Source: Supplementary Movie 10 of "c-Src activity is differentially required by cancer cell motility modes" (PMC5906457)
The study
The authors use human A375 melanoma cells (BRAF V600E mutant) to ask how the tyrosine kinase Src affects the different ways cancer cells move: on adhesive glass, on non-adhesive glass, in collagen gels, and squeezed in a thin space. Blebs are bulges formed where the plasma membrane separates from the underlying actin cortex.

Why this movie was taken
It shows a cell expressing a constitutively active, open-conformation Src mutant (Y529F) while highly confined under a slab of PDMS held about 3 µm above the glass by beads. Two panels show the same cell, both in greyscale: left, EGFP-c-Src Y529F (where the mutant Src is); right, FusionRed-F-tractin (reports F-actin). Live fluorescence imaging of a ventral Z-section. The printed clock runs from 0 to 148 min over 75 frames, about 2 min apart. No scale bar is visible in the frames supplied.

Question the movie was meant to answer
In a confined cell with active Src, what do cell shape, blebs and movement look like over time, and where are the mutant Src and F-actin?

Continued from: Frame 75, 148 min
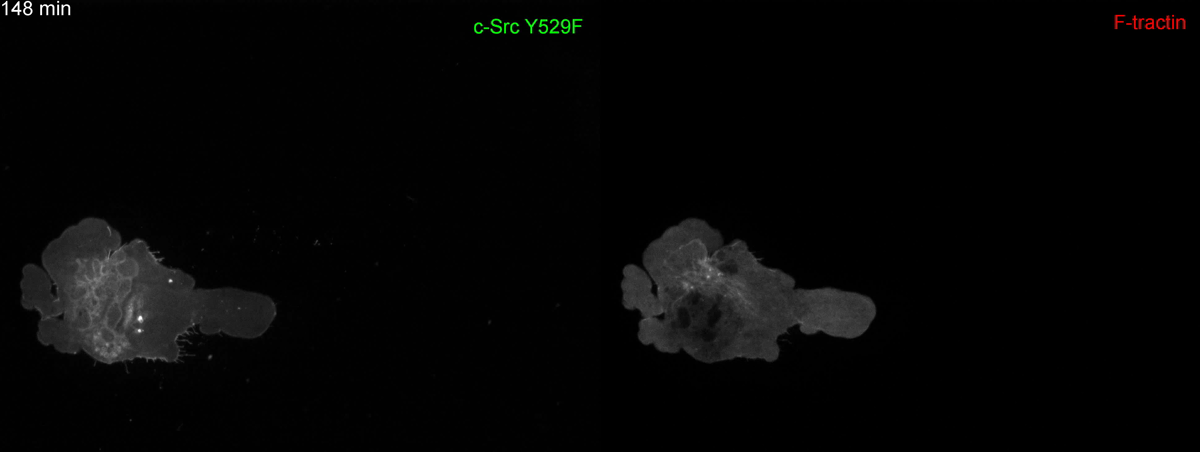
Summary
This confined melanoma cell behaves as a pressurised cytoplasm inside a contractile cortex that repeatedly fails and is rebuilt. Dim, F-tractin-poor lobes inflate, and some gain actin rims before withdrawing (48–52 min). Contraction on one side probably pushes cytoplasm to the other, as in the reversals at 26–28, 70–72 and 108–112 min. While the whole cell is in view its projected area varies by only about 3%, so the outlets exchange a nearly fixed volume. Some last longer, including the arm from 122 min and the right arm to 148 min, but none becomes a stable leader.

The nucleus travels slowly, by nearly three of its diameters in 148 min, first downward and then, after about 74–80 min, mainly to the left. Src-positive fragments left on the substrate stay fixed from 46 min while the nucleus moves on by about 1.5 diameters, so that part is not field drift. Mutant Src changes from a granular perinuclear patch at 0 min to a reticular mesh by 20 min and rings around large, F-tractin-dark compartments by 74 min.

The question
The movie answers this partly. The cell is irregular and multipolar throughout and creeps without a persistent front, ending with an arm pointing away from its net direction. Mutant Src occupies perinuclear membranes, puncta, the cell outline and folds, with no enrichment at large bleb tips. F-tractin is dim in new lobes and marks retracting rims, perinuclear puncta and two kinds of basal line. Lines without Src (0, 24, 56, 80, 148 min) fit cortex left behind; lines shared with Src (20, 46, 104, 112, 114 min) fit membrane folds or clefts with cortex.

The study's other movies help. A confined cell with EGFP alone was also multipolar for about an hour, but by 72 min had one large bleb and then left the field; a kinase-dead Src (K295R) cell did much the same from 60 min. A second Y529F cell stayed multipolar for 198 min, although a wild-type Src cell also showed no lasting travel for most of 300 min. These fit active Src hindering a stable leader, but they are single cells, some imaged in a central section, and in earlier work only about 40% of confined A375 cells migrated rapidly (PMC4522647), so this remains suggestive.

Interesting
First, Src-ringed compartments enlarge from 46 to 106 min and remain large to 148 min, some overlapping the nucleus. They could be swollen endosomes, macropinosomes or ventral membrane folds still open to the outside. In HeLa cells, blocking Rab11 recycling gathers Src in large perinuclear vesicles (PMC5524651), so stalled recycling is another possibility. I am confident of the change but unsure of its identity. Wild-type and kinase-dead Src also gather beside the nucleus, so that location alone does not require activity. Dextran uptake, Rab11 labelling and a membrane-impermeant dye would separate these.

Second, Src-positive fragments persist where the cell has been. The cell probably sheds retraction fibres, implying attachment despite bleb-based shape change; confidence is moderate. Staining for integrins and paxillin, and repeating on passivated glass, would test this.

Third, drift accumulates although protrusions reverse. Attachments or asymmetric contraction may bias many small steps; the bend in the path makes a constant external push less likely. Leader blebs elsewhere are driven by cortical actin flow from tip to neck plus friction (PMC8253594), and 2-minute frames cannot show whether flow is missing here. Faster imaging of F-actin with myosin, tracking of many cells and local ablation of the cortex would distinguish these.

